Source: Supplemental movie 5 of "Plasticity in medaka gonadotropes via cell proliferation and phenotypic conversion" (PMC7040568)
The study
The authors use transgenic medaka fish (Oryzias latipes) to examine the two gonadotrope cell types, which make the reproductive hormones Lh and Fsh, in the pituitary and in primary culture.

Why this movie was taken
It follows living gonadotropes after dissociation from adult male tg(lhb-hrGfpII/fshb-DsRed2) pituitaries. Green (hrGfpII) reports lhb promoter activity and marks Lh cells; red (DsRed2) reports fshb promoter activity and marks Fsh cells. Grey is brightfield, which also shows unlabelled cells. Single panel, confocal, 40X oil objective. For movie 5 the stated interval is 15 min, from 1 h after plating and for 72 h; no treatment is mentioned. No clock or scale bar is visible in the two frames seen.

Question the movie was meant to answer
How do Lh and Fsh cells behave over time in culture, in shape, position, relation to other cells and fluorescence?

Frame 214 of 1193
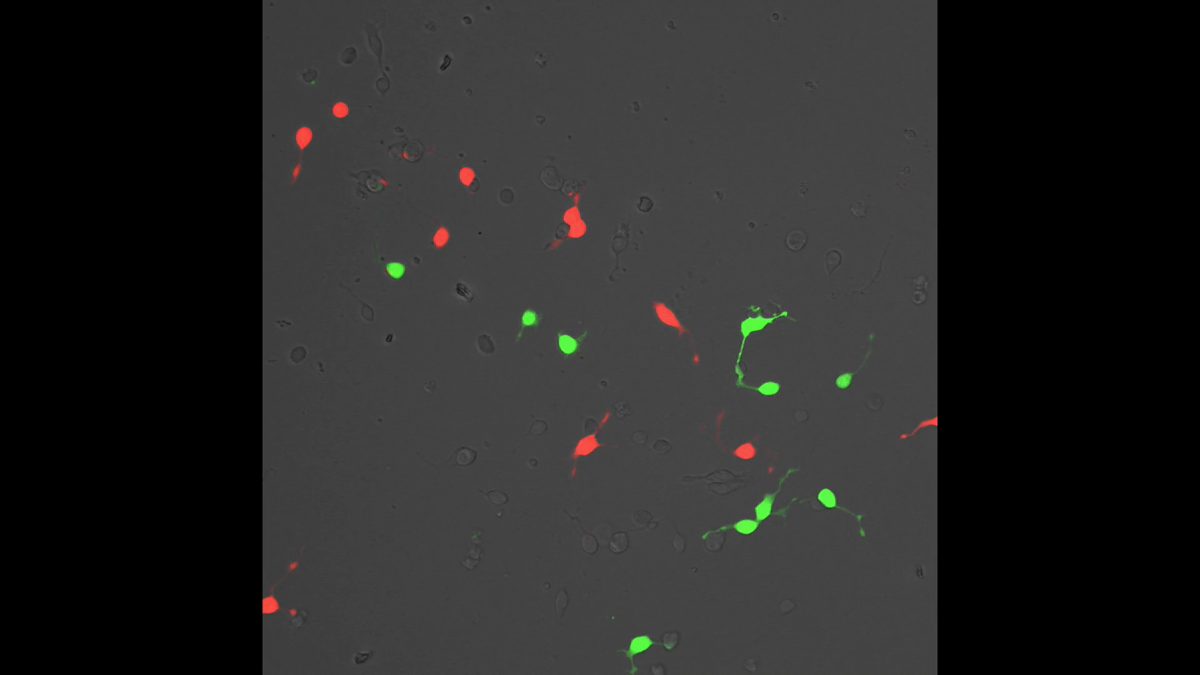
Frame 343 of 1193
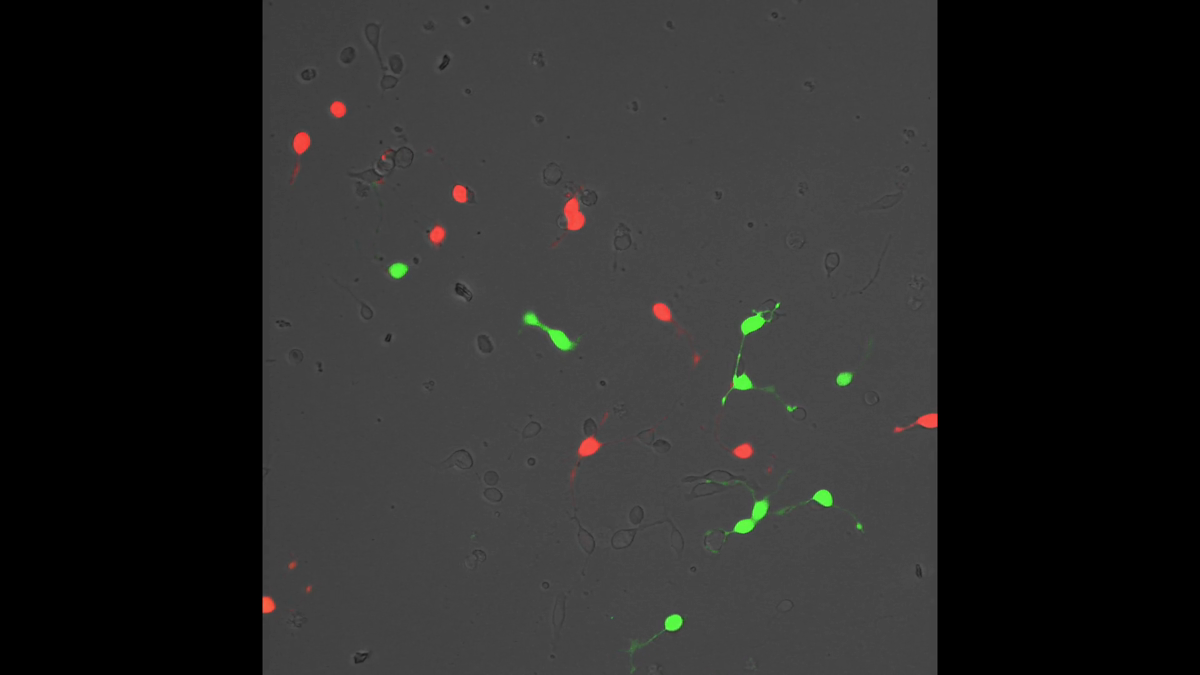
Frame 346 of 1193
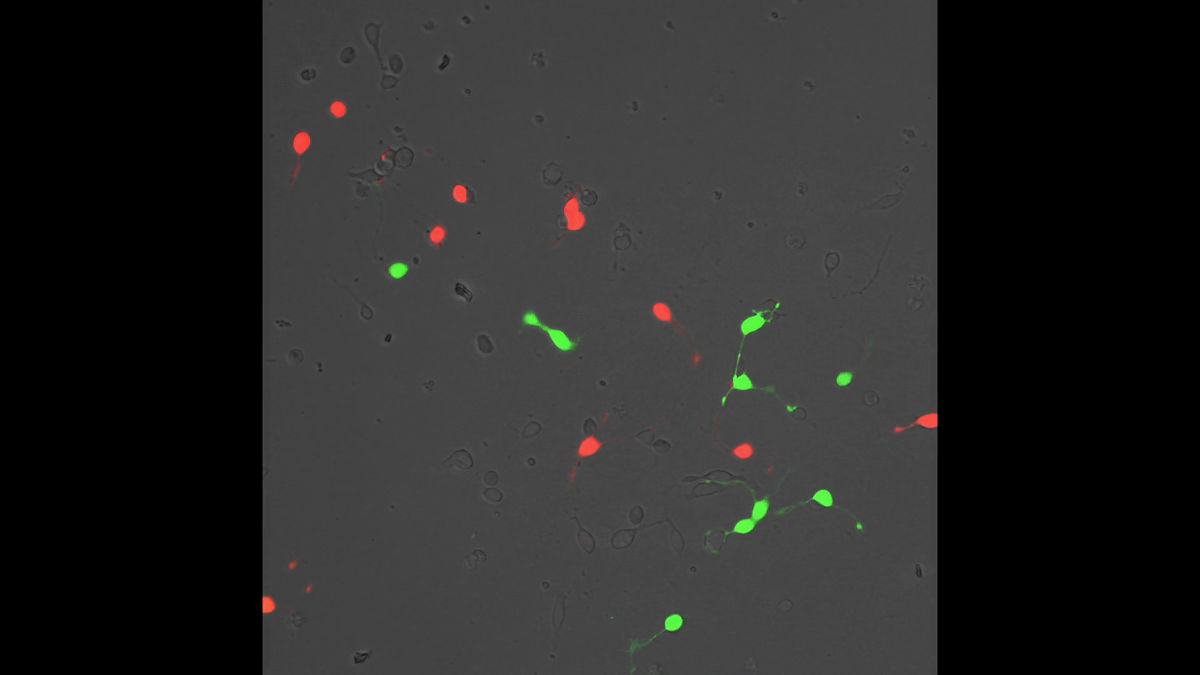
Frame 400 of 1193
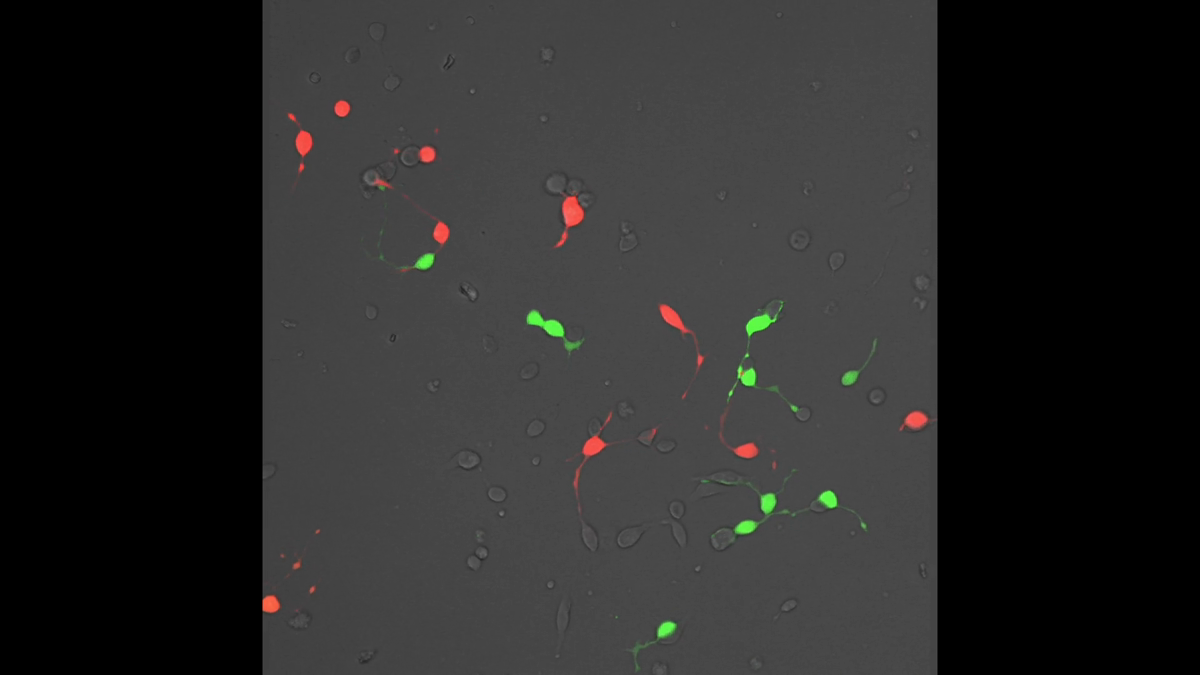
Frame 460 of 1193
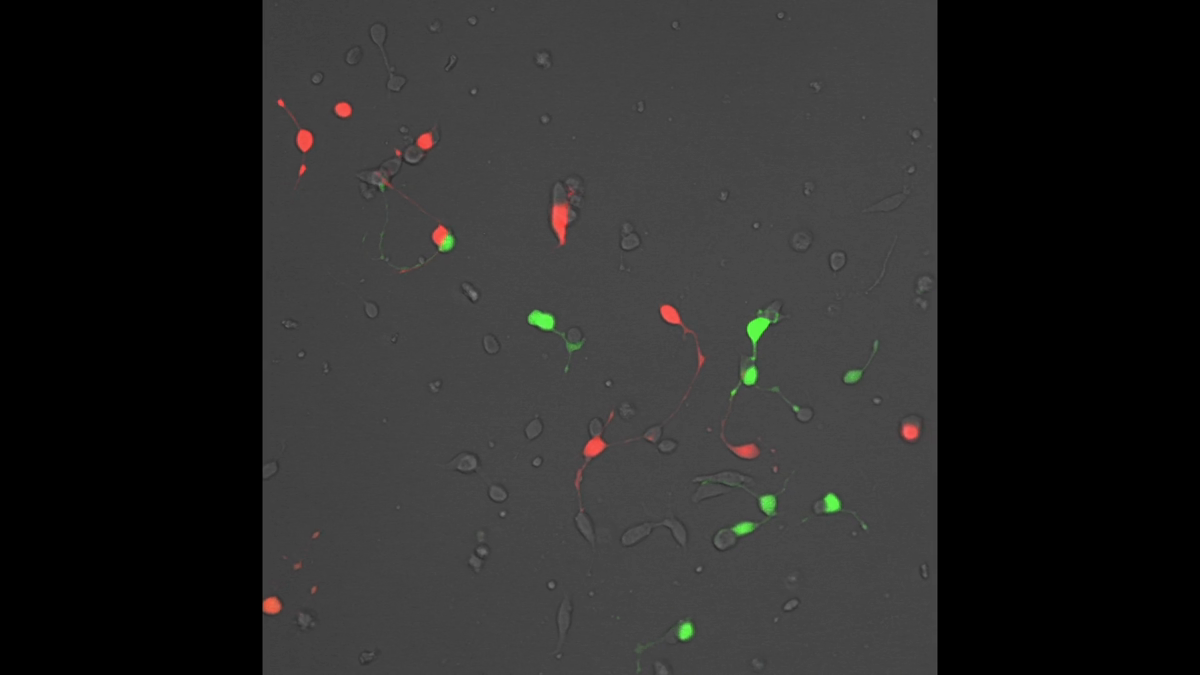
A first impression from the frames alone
One isolated Fsh cell gains hrGfpII in two steps and keeps DsRed2. Seen: the cell carries only DsRed2 at first. It gains hrGfpII, sits at a plateau, rises again around frames 579-607, and stays strongly double-labelled to the end, while the other Fsh cells keep one reporter. The earlier measurements in the notes put the start near frame 225 and the final level at about nine times baseline. No Lh cell touches it in view, so lasting contact with a visible Lh cell is not needed. Inference: the lhb promoter has switched on in a cell with fshb history, and the two-step rise suggests two activation episodes rather than slow drift. DsRed2 is long-lived, so it cannot show whether fshb is still active. One odd coincidence deserves a test: a dim Lh cell nearby disappears between frames 137 and 171, shortly before the rise, so uptake of released hrGfpII is a remote alternative. A second rise hours later fits promoter activity better.

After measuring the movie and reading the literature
Red Fsh cell gradually switches on Lh reporter
One of eleven red (Fsh) cells in view, lying apart from other labelled cells, gains the green Lh reporter over days; its apparent second step coincides with a focus change seen in other cells and may not be biological, and the paper already reports and plots this kind of switch.

The deciding test for the two-step claim, a raw z-stack or focus-independent green reference, is not available, and the substitute gave mixed results. That part stays open; the rest is clear.

One of 11 Fsh cells, at the lower left and touching no labelled cell in view, gains the green Lh reporter. With brightfield cancelled, its green averages 6.2 early and 54.6 after frame 1000, steadily above controls from frame 227. Nine of 11 stay flat, and one cannot be scored because a green Lh cell presses on it. The gain also appears in the cell's own beads and rim and persists once the whole cell is in view. Bleed-through or an overlying cell is therefore unlikely.

The raw curve has a plateau and a second rise. But all 7 distinct Lh trackers dim by frames 540-575 and brighten again by 640-675, and red dips in the focal cell and two others. At the frame-775 stage and focus jump focal green falls to 0.71; two dim Lh trackers fall to 0.83-0.85, four barely move and one rises. Dividing by the dimmest Lh cell turns the curve nearly straight (slope ratio 37 to 1.26). The other five references leave ratios of 2.5 to 9.4, and the focal rise, 2.19-fold, exceeds any reference. Those references sit near the display ceiling and should under-correct, yet one success in six is modest evidence. I put a true second episode at about 0.2.

Red persists, but at a display ceiling, so its amount is unknown. The nearby Lh cell did lyse between frames 137 and 143, but a closer Fsh cell never turned green, so uptake is very unlikely.

In the Gnrh1-treated movie, 5-6 Fsh cells gain green; three keep at least 70 px from any green-only cell, and none of these three shows two steps.

The source paper already states that some Fsh cells start the Lh reporter in culture, some after 15 h, without losing DsRed2. It plots three single cells, none two-step, counts converters with and without Gnrh1, and finds Lh protein in some. Figure 5I-K seem to show this culture with the cell just out of frame.

Seen: reporter gain in one cell and a shared dip and recovery. Inferred: lhb promoter activation. Untested: its cause, continued fshb activity, and the second step. The event is published; the only possible novelty is confounded with focus.

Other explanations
(1) Two promoter activation episodes. For: raw slope ratio 37, residual 2.5-9.4 with 5 of 6 references, focal rise above all references. Against: timing shared with 7 of 7 Lh trackers, slope ratio 1.26 with the dimmest reference, a rim ratio nearly halved in one image at 775, showing the signal is position-dependent. About 0.2. (2) Uptake of hrGfpII from the Lh cell that lysed between frames 137 and 143. Against: Fsh cell F was closer (141 vs 220 px) and stayed flat; the rise lasts hundreds of frames. About 0.01. (3) Bleed-through, autofluorescence or immature green DsRed2. Against: 9 of 11 equally red cells flat; sequential channels. About 0.03. (4) An Lh cell over, under or beyond the edge. For: no z-stack, cell cut until about 775. Against: uniform orange soma and green beads after the whole cell is in view. About 0.03.

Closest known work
PMC7040568 (opened, the source; nearest): same event, reporters and culture system, DsRed2 retained, single-cell curves. Left as new: only the unconfirmed two-step shape and this individual untreated cell. PMC7750530 (opened, passages): review listing phenotypic conversion as a plasticity route and citing the source. PMC11565244 (abstract only): zebrafish LH and FSH gonadotropes each express both beta subunits in unequal ratios. PMC5747351, PMC3075210, PMC7871365 (abstracts only): pulsed hormone-promoter activity in pituitary cells, the known kind a true two-step rise would belong to.

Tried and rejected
Crops that missed or clipped the cell. First measuring script returned nothing and was rewritten. Red-based focus correction abandoned: soma red is at display ceiling. Merged Lh trackers (1/5, 2/3, 6/8) counted once each. A clean focus correction was tried with six references and succeeded with only one. Absolute timing not used: about 400 distinct images at 15 min do not fit 72 h.

